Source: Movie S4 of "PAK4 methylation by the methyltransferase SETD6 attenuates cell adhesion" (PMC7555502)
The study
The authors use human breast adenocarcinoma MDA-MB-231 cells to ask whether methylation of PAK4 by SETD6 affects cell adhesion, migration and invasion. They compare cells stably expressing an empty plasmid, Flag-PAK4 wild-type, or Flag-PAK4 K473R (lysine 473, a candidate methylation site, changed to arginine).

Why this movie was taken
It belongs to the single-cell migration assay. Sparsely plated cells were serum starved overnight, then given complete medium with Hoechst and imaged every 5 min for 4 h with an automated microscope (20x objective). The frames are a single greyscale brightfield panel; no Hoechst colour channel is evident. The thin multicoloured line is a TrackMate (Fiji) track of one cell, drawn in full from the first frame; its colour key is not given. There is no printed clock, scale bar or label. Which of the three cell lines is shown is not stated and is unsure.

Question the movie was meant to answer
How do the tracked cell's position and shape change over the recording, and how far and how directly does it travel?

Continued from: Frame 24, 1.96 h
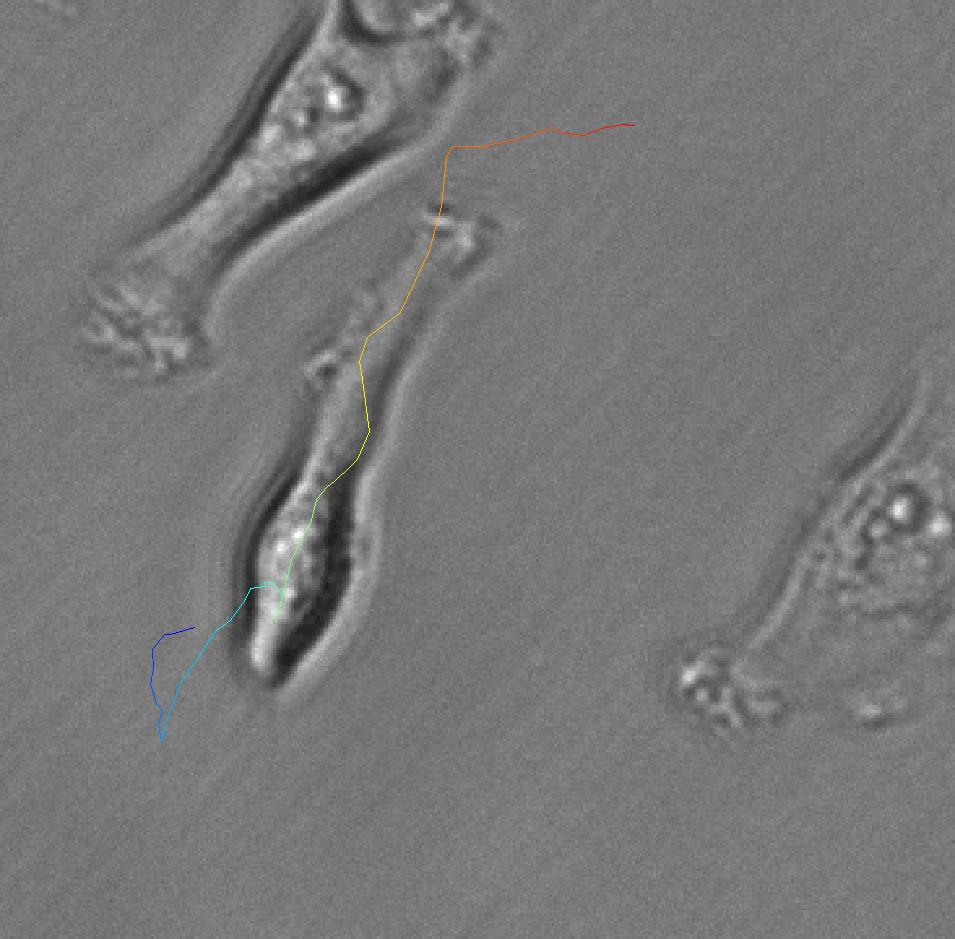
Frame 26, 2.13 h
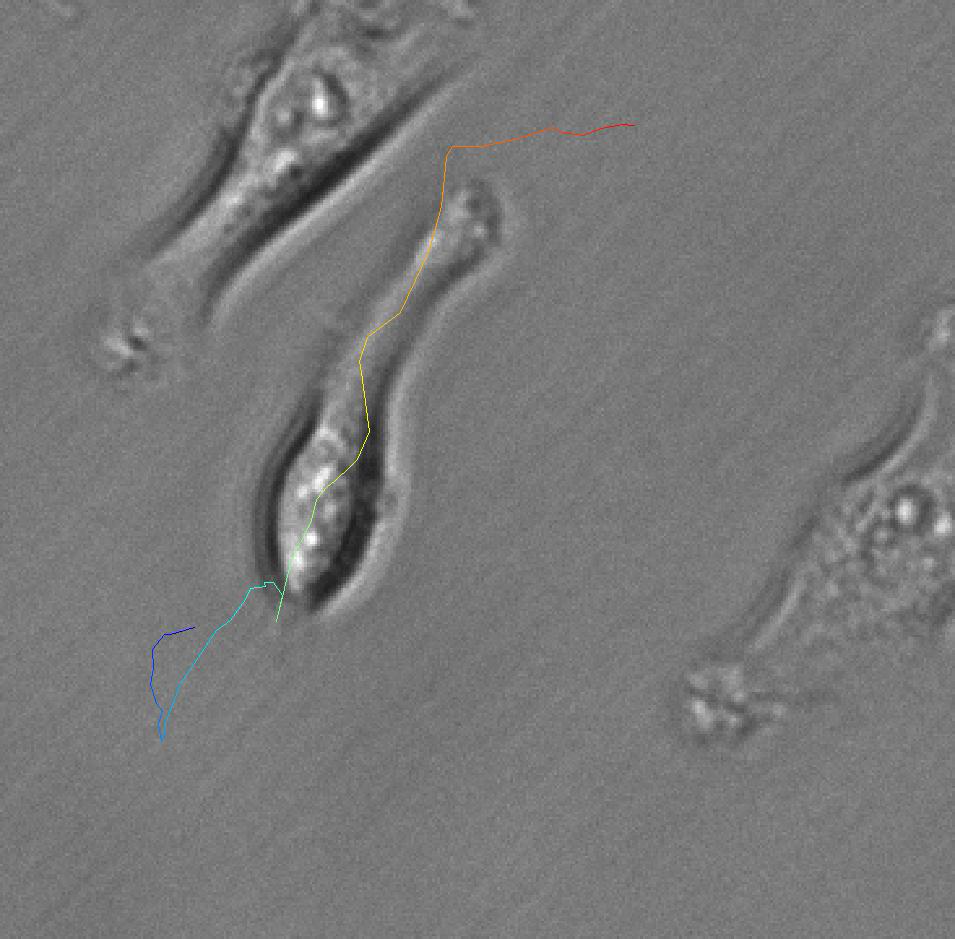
The tracked cell carries its body toward the upper front, with the rear moving faster than the tip. By 2.04 h the rear has rounded into a smooth, blunt end. This fits cortical myosin tension acting after adhesion is lost, with no sign of the lower front restarting. The bright structures in the nuclear region move upward too, along the track. Rear retraction then slows, and by 2.13 h that end has tapered slightly, perhaps held by a small residual attachment.

The upper tip advances only a little. Its flank ruffles are gone by 2.04 h, and by 2.13 h its small lamella has become a thicker, rounded club with little ruffling. Protrusion has therefore weakened while the tip holds, so this step is probably driven by contraction against that anchor. Cytoplasm pushed forward could contribute to the swelling.

The upper neighbour's far lamella shrinks to a small ruffled patch while ruffles appear beside its nucleus. The right neighbour loses its remaining lower-margin ruffle, but its corner shrinks and then re-expands.

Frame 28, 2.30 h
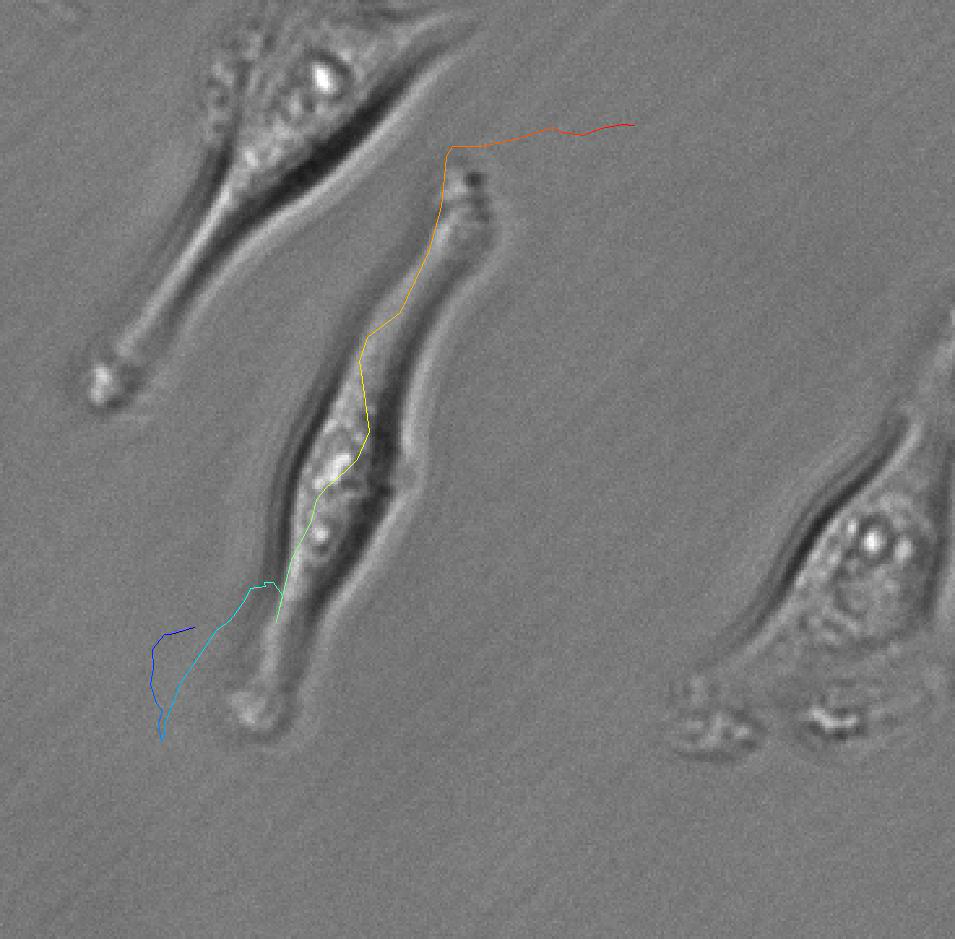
The tracked cell restarts its lower front once more, so the release at 1.96 h did not end the tug-of-war. Between 2.13 and 2.21 h the tapered end sends out a flat, ruffled protrusion about a quarter of the cell's length. By 2.30 h its growth has slowed and it has narrowed into a shaft with a small ruffled knob. The textured, flat shape favours a burst of Rac-driven actin assembly over a pressure-driven bleb, with the shaft then drawn in by tension. The taper at 2.13 h may have marked this restart rather than a residual attachment.

The upper tip also ruffles again and advances slightly by 2.21 h, then holds. The bright structures creep upward, so the new protrusion has not yet redirected the body.

The upper neighbour's nucleus moves away from its far process, which lengthens and thins to a ruffled knob. The right neighbour reopens a ruffling lower lamella, and its nucleus shifts toward that side as its flanks thicken.

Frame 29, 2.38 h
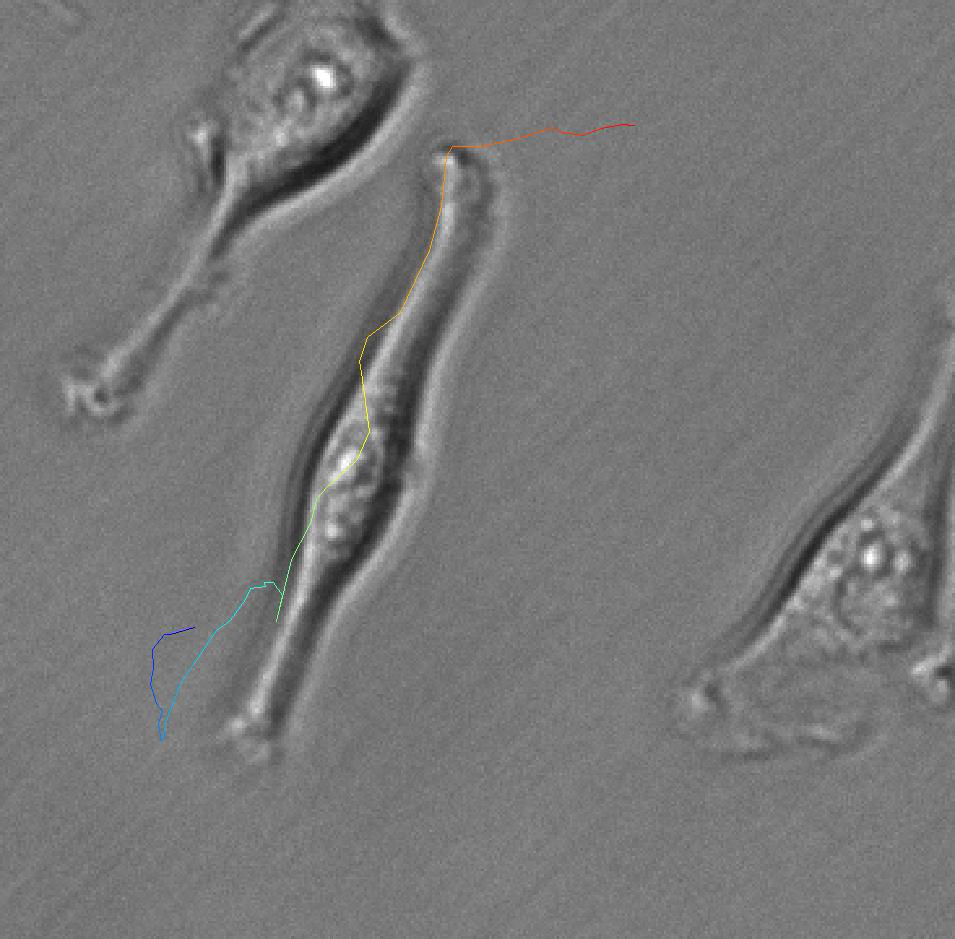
The tracked cell is under tension between two attached ends, growing longer and slimmer as both tips advance slightly. The upper end gains a little ground, but its ruffled club narrows into a smoother process with a small active tip. The lower knob also advances, with small irregular ruffles, so actin assembly there has not stopped. The nuclear region still creeps upward with its bright structures, which suggests the upper anchorage carries more of the load. Renewed lower protrusion therefore slows rearward release without reversing body transport.

The upper neighbour pulls in its pointed upper-right corner, and that flank rounds, probably by adhesion release and cortical contraction. Its nucleus stays nearly still while the far process thins and its tip reaches further, with faint ruffles along the shaft.

The right neighbour's lower lamella spreads into a thin, continuous sheet as its coarse ruffles fade, while one corner condenses into a knob, perhaps an adhesion site under tension. Its nucleolus shifts slightly toward that lamella. A compact ruffle also appears at its opposite lower side, though its ownership is uncertain near the frame edge.

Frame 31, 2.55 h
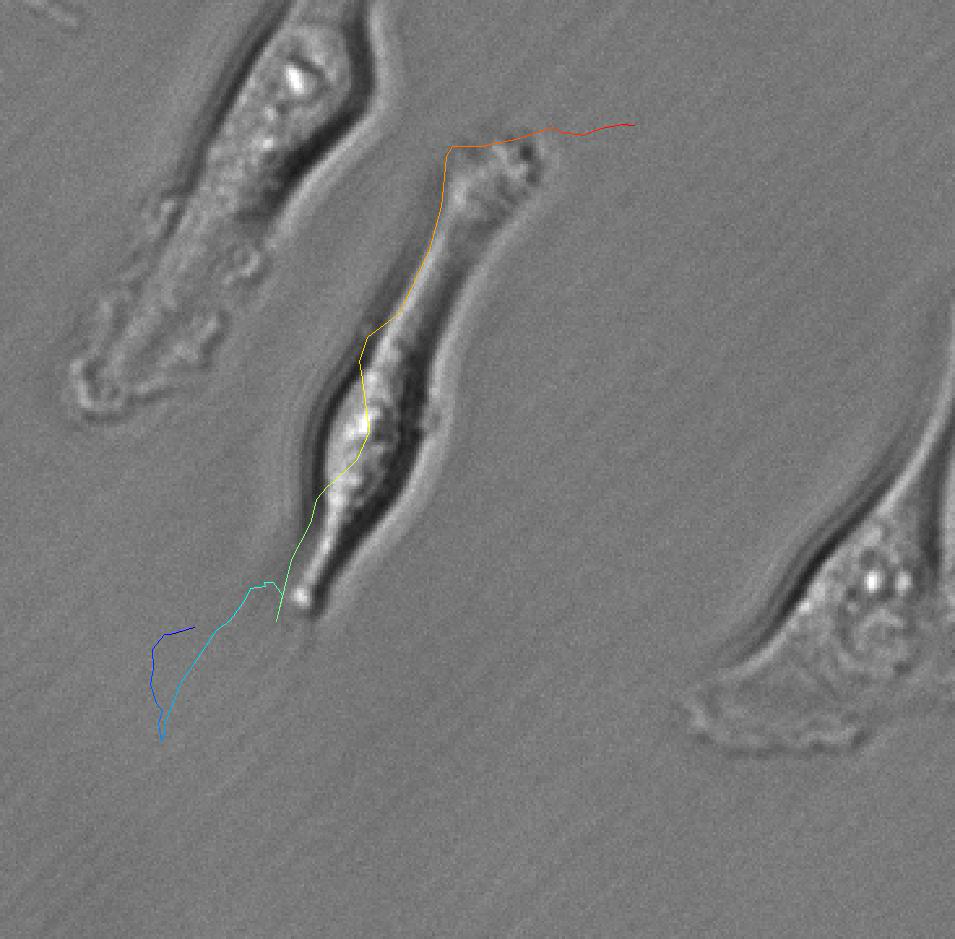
The tracked cell commits again to its upper front, opening a lamella there before its rear lets go. By 2.47 h the upper tip has widened and carries transverse ruffles, so actin assembly has probably restarted, while the lower tip still reaches outward but narrows. By 2.55 h the lower shaft has recoiled by a little over a quarter of the cell's length to a small knob, as expected when stretched adhesions fail under myosin tension. The bright structures move upward only about a fifth as far as the rear. The lamella leans toward the side where the track later turns.

The upper neighbour rebuilds its thin process as a broad front. Ruffles flank the shaft near the body at 2.47 h and a lamella reaches the tip by 2.55 h, with granular cytoplasm following. An outward-travelling actin wave fits well, though successive local bursts remain possible.

The right neighbour's nucleoli move toward its nearly stationary lower lamella. Its corner knob flattens into that sheet, which weakens my reading of it as a tensioned adhesion.

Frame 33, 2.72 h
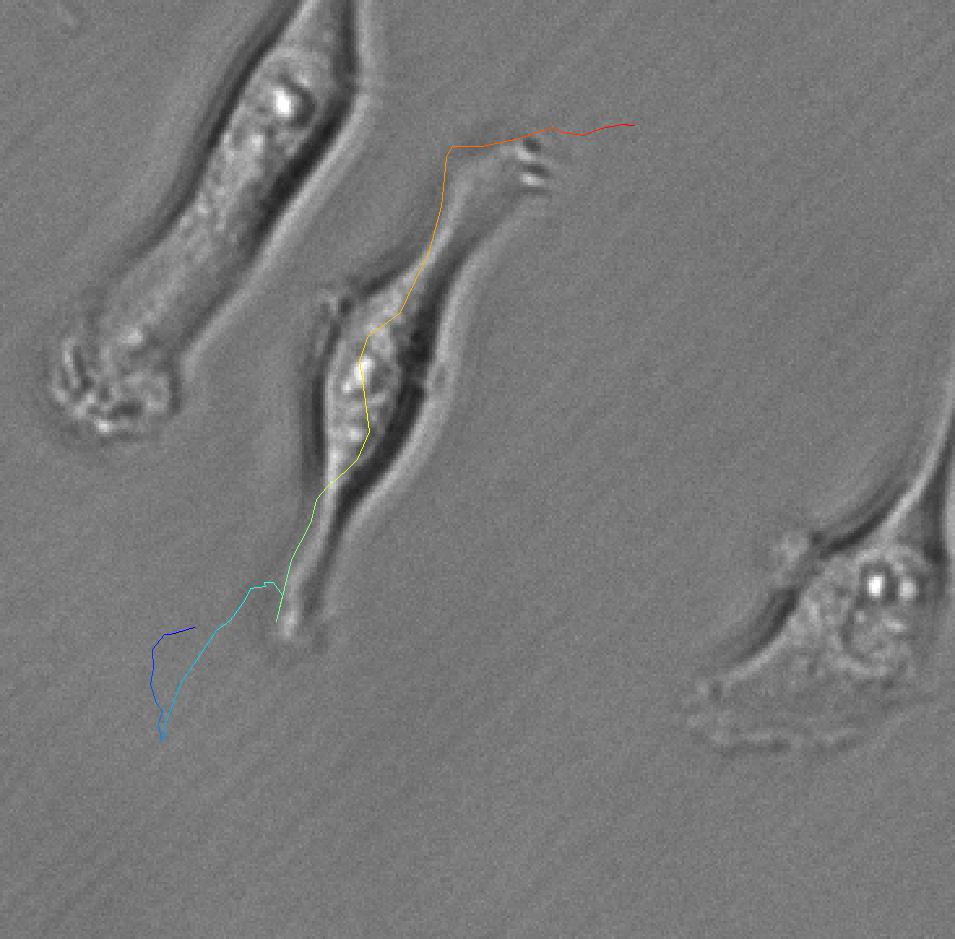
The tracked cell carries its body toward the upper front even as its recoiled lower end protrudes again, so protrusion and body transport are uncoupled. By 2.64 h the lower knob has spread into a small ruffled pad, and by 2.72 h it has advanced as a slim shaft with a faint active tip. Local actin assembly probably restarted once tension fell. Meanwhile the nuclear region's bright structures move up along the track, so contraction against the upper anchorage still dominates. The upper lamella barely advances: its ruffles retreat to the outer corner, on the side where the track later turns. A new ruffle on the flank beside the nucleus condenses into a small side protrusion.

The upper neighbour's ruffles clear from its shaft and gather at the tip, supporting my outward-wave reading. The shaft thickens as its nucleus follows.

The right neighbour's lower ruffling weakens and a side protrusion appears on its flank, while its nucleoli barely move.

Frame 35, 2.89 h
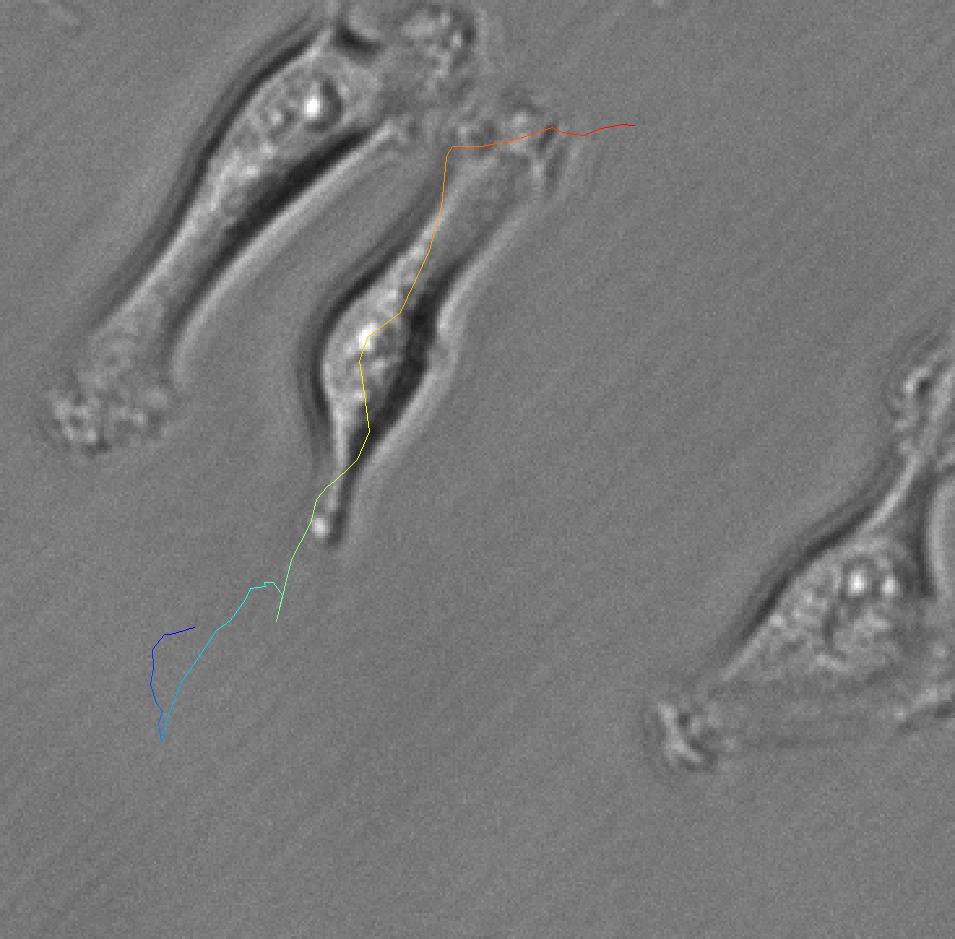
The tracked cell strengthens its upper front, and its lower end then recoils again. By 2.81 h the upper ruffles have grown and moved outward while the lower tip still holds a small ruffled pad. By 2.89 h the upper lamella has fanned wide, with ruffles along its edge, and the lower shaft has snapped back by about a fifth of the cell's length to a compact knob. Rear adhesions probably failed under myosin tension. The bright structures creep up the track, and the flank protrusion has vanished, so it never became a competing front.

The upper neighbour opens a second front beside its nucleus, a small ruffle that becomes a broad lamella within five minutes. Its nucleus shifts that way as the old shaft thins, although the old tip holds. The new lamella nearly meets the tracked cell's front. Contact repulsion could reinforce the coming turn away, but the earlier lean preceded this approach.

The right neighbour gathers its lower ruffling into one corner, and its nucleoli shift toward that side.

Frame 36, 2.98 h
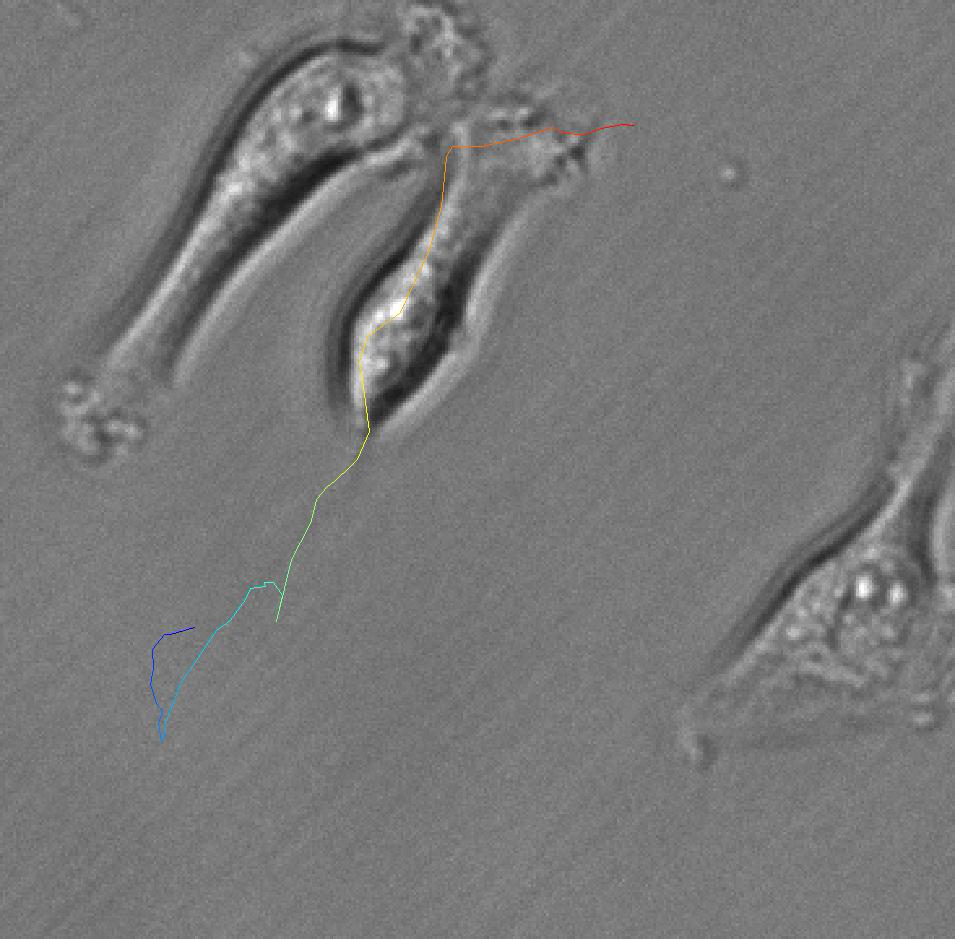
The tracked cell completes its rear release. In five minutes its lower shaft and knob are absorbed into the body, bringing the rear forward by roughly a quarter of the cell's former length. The bright structures in the nuclear region move about a third as far, but clearly more than in recent intervals, so losing that anchor probably freed the body to follow contraction against the upper adhesions. The smooth, strongly refracting rear shows no new protrusion, although this end has restarted after similar releases.

The upper lamella spreads sideways, with ruffles along its edge and its active corner reaching further toward the side where the track turns. It does not collapse where it nearly meets the neighbour, so there is no sign yet of strong contact-induced retraction.

The upper neighbour's nucleus keeps shifting toward its newer lamella. Its old shaft thins and the tip condenses to a small ruffled patch, while the flank behind the nucleus rounds as a pointed corner disappears. The right neighbour's lower corner pulls in and loses most of its ruffling.

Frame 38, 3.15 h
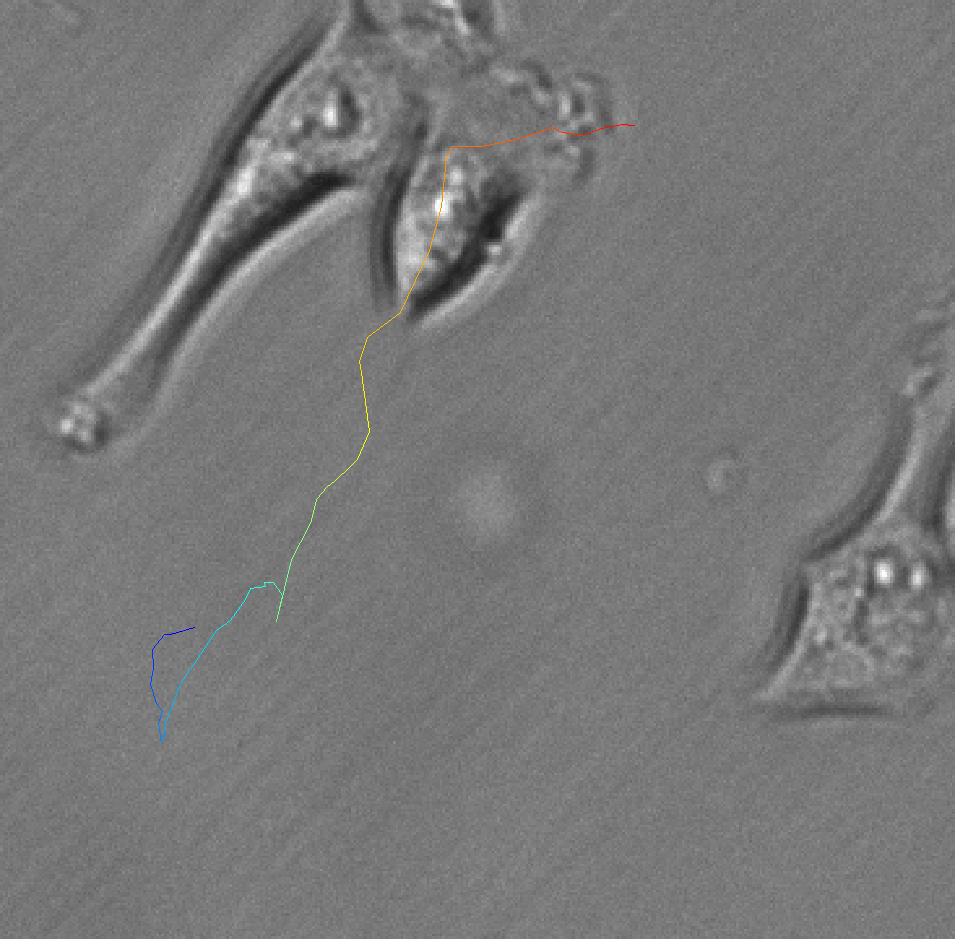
The tracked cell delivers its body to the upper front in its fastest sustained advance of recent frames. By 3.06 h the rear has rounded and moved up sharply; by 3.15 h it slows and tapers, while the nuclear region's bright structures keep climbing almost as fast. Rear release therefore leads and the body catches up, as expected if myosin contraction pulls against the front's adhesions. The neck shortens until the thick body adjoins the lamella. Ruffles extend only slightly outward, toward the coming turn, so transport outpaces protrusion. The taper could mark a residual attachment or another restart.

The upper neighbour's newer lamella spreads until its boundary with the tracked cell's is indistinct. Contact or overlap is likely, yet neither front collapses. Its old tip shrinks to a knob, while its nucleus now stays put.

The right neighbour loses its lower ruffling and withdraws that margin and corner, which become smooth. Its nucleoli shift slightly back toward its upper process, reversing their earlier drift.

